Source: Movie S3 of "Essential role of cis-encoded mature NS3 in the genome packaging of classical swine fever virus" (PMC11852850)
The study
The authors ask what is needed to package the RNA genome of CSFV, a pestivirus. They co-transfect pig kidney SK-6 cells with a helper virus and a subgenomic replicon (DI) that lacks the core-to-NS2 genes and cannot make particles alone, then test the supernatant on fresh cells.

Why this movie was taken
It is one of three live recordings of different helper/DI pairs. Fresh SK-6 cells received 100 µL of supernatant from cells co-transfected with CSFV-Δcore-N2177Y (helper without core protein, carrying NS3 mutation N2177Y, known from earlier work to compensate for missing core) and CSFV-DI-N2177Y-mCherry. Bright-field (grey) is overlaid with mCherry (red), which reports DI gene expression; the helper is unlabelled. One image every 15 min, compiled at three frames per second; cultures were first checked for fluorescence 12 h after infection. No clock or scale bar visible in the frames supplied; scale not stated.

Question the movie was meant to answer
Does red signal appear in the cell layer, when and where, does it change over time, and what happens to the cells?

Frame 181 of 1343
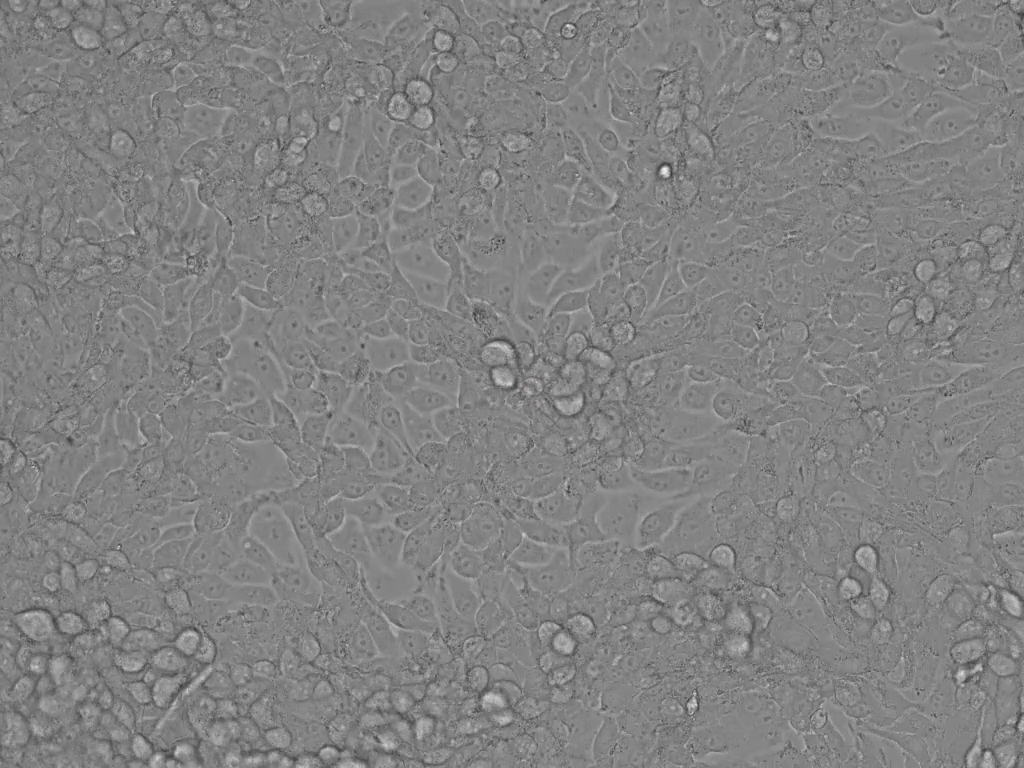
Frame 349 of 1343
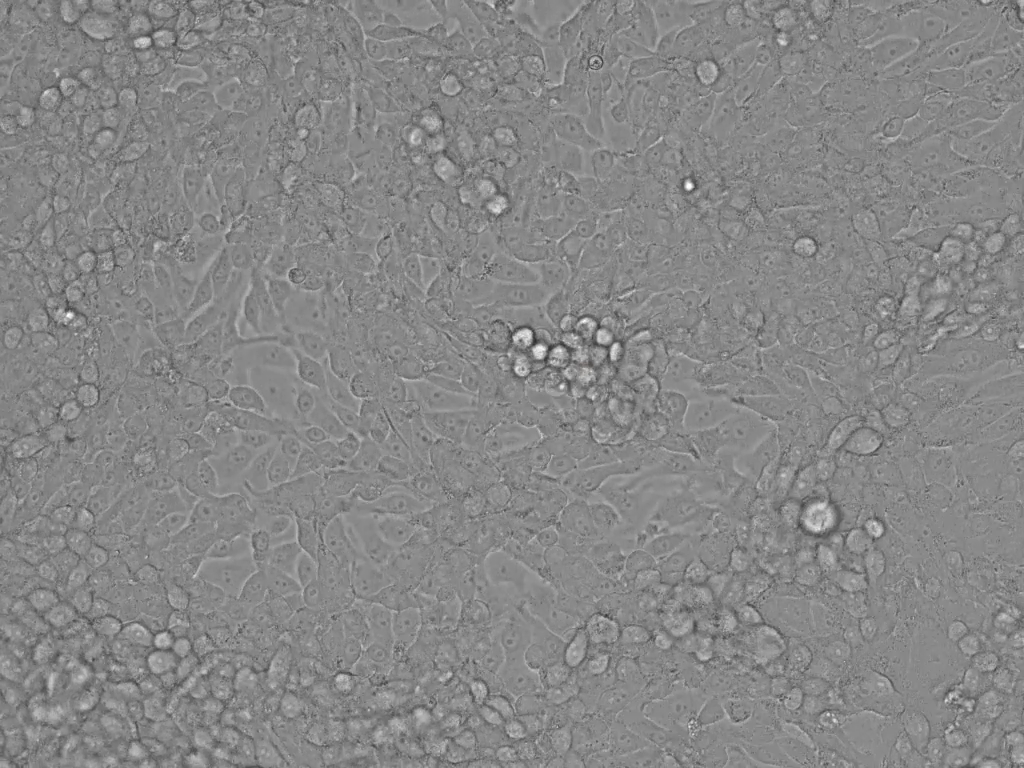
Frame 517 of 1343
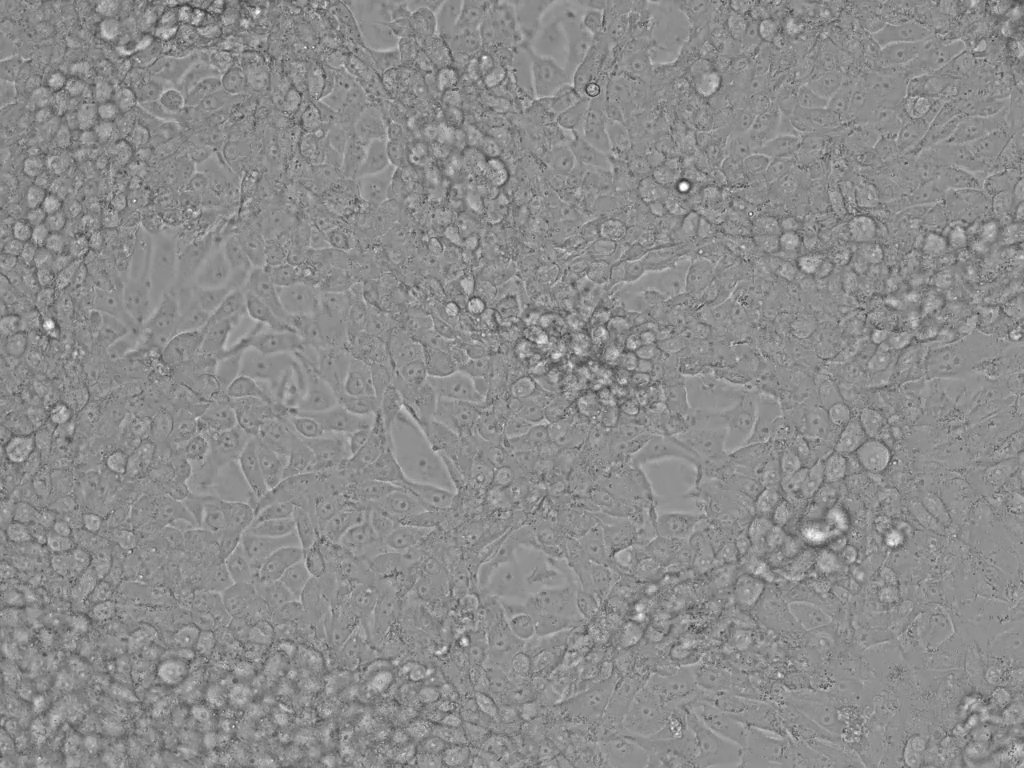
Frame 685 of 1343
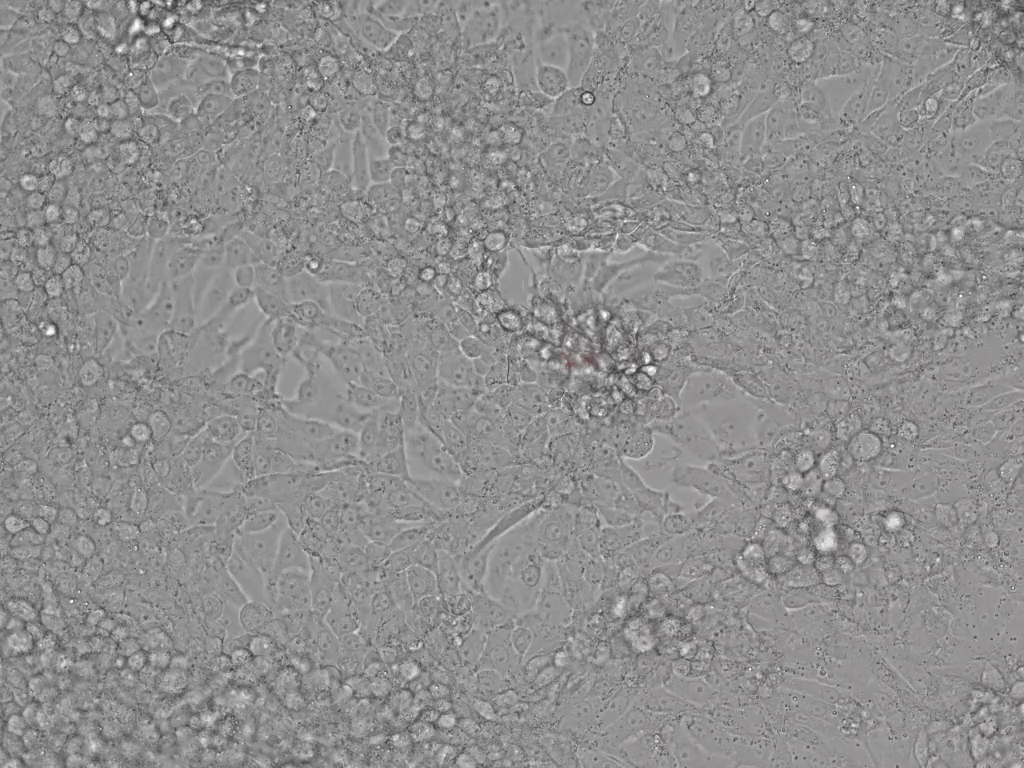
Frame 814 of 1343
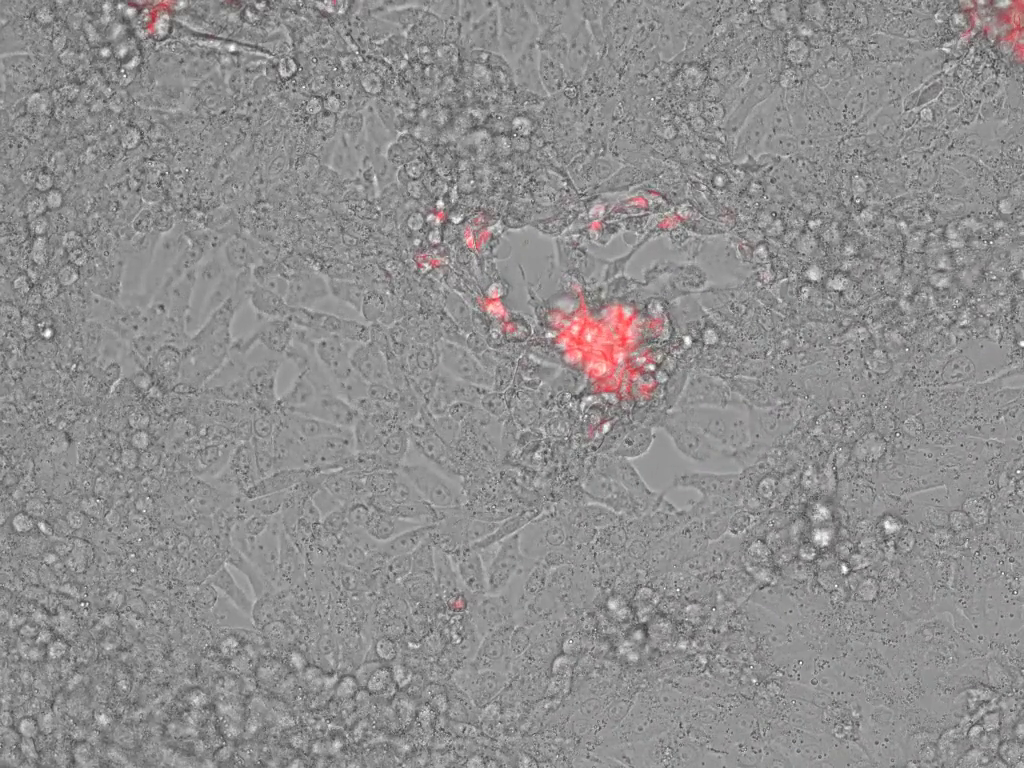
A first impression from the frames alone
A mound forms at the site of the first faint DI signal, about a day before strong expression emerges from its core. Frames show flat cells with faint mCherry at 77-115, rounding by 154-192, a heap of refractile spheres by 345-384, then small wedge-shaped cells around a dark centre at 460-685, where strong mCherry later appears. Mounding of infected cells squeezed by uninfected neighbours is known for some bacterial infections of epithelia. A similar squeezing of DI-positive SK-6 cells is inference. mCherry-dark mounds in the same field argue for ordinary crowding as the alternative.

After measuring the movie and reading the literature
Cells heap up where viral signal first appears
In one mound in one recording, pig kidney cells heaped up around the only faintly red, virus-marked cells about a day before much of that heap turned bright red, but 21 of 23 heap-like sites in the same field stayed unmarked, so the infection may not have caused the heaping.

What cannot be tested comes first: there is no mock or helper-only movie, no helper label, and no nuclear tracking or force measurement, so cause and mechanism are open. What is seen is one mound in one movie.

One new image occurs about every 4.5 file frames, so the recording lasts about 75 h. From frames 58 to 659 red above 3 grey levels occurs in the central box in 78 of 130 images and outside it in none. Two adjacent cells look pink, where the paper speaks of one. The signal almost vanishes between about frames 367 and 508, so continuous identity is inferred.

Around these cells the layer heaps up. Texture climbs from 1.07 times the field median at frame 76 to 3.30 at frame 385, while most of the heap shows no mCherry. Strong red appears inside it from about frame 700, some 35 h after the first faint red.

Neighbours move in, modestly. The flow method recovered an imposed contraction. At frames 145-400 it finds about 13 px of cumulative inflow near the site, equalled by 1.2% of other centres, but by 10% at longer range. Inflow stops after frame 400.

Several results go against a specific effect of infection. Of 23 textured peaks at frame 385, 21 were not red by frame 838; a dark heap was the more textured at frame 538; and the other peak that turned red had no early red. The full sequence repeats in neither other movie. Movie S1 has red-centred heaps with dark cells, but red is bright from the start, and only 3 of 8 dark textured peaks there later turned red. Movie S2 has a bright doublet for about 50 h without an obvious early mound.

The paper reports the lifted cell, gap and late plaque, and attributes the gap to slow helper establishment. Figs 3, 5 and 6 show fixed cells only; Fig 7, blots, was not opened. I found no description of the dark heap. The nearest mechanism I opened is Listeria mounding by uninfected neighbours; measles centres also detach as groups.

The sequence is confirmed once. Seeding by DI-positive cells is possible (about 0.4), ordinary crowding equally so, and squeezing by uninfected neighbours is untested (about 0.1). Mock and helper-only time-lapse with nuclear and helper labels would decide.

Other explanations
1) Ordinary crowding, faint cells there by chance (~0.4). For: heaps at frame 7, 21 of 23 peaks stay dark, authors describe overgrowth. Against: the only clear early site coincides with the strongest heap at frame 385, but this is one event chosen after the fact. 2) Unlabelled helper virus in the dark cells causes the rounding (~0.1). It is invisible here; against, helper-only cells are not obviously heaped in Figs 3 and 6, which are single fixed views. 3) The heap cells already carry DI below detection (~0.2, overlapping the main reading): 8-bit compression and unknown display threshold prevent exclusion. 4) Squeezing by uninfected neighbours, as in Listeria mounds (~0.1): the weak inflow is compatible; infection status and forces unknown. 5) Focus change: focus shifts between images, so texture values are approximate; field normalisation reduces this and the heap is visible by eye. 6) Compression artefact for the red: unlikely, 0 of 130 images exceed 1.5 outside the box. Percentages overlap and do not sum to one.

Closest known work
Nearest opened: PMC11852850 (source, passages): same movie; reports lifted faint cell, gap and late plaque. New beyond it: the multicellular, mostly dark heap during the gap, and its comparison with dark heaps. PMC9257086 (opened, passages): Listeria-infected MDCK cells squeezed into mounds by uninfected neighbours, ~16-24 h; same general form, but bacterial, and the infected cells form the mound. PMC11852777 (opened, passages): measles infectious centres detach as groups by EMT and live-cell extrusion; the centre is already infected. PMC8310069 (opened, passages): reporter cytopathogenic CSFV in SK-6; no mounding in passages seen. Abstract only: PMC10066035 (enterovirus A71-infected cells extruded from organoids), PMC11998495 (S1P-driven shedding in measles), PMC6336878 (tupanvirus-infected amoebae aggregate with uninfected cells and promote spread).

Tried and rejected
Texture overlap: 87% of new red area at frame 838 lay in the top-20% textured area of frame 646 (72% from frame 460; S2 84%; S1 54% and 30%), but only 8.4% of that textured area turned red in this movie, and the test cannot separate mounding before infection from spread in dense areas. A fixed box on the dark heap at (815,600) missed its centre and read 0.9-1.3; peak detection replaced it. A first flow script failed with a syntax error. Nuclear tracking was not attempted because of focus changes and overlapping cells. Six literature searches found no pestivirus mound report, which does not prove absence.

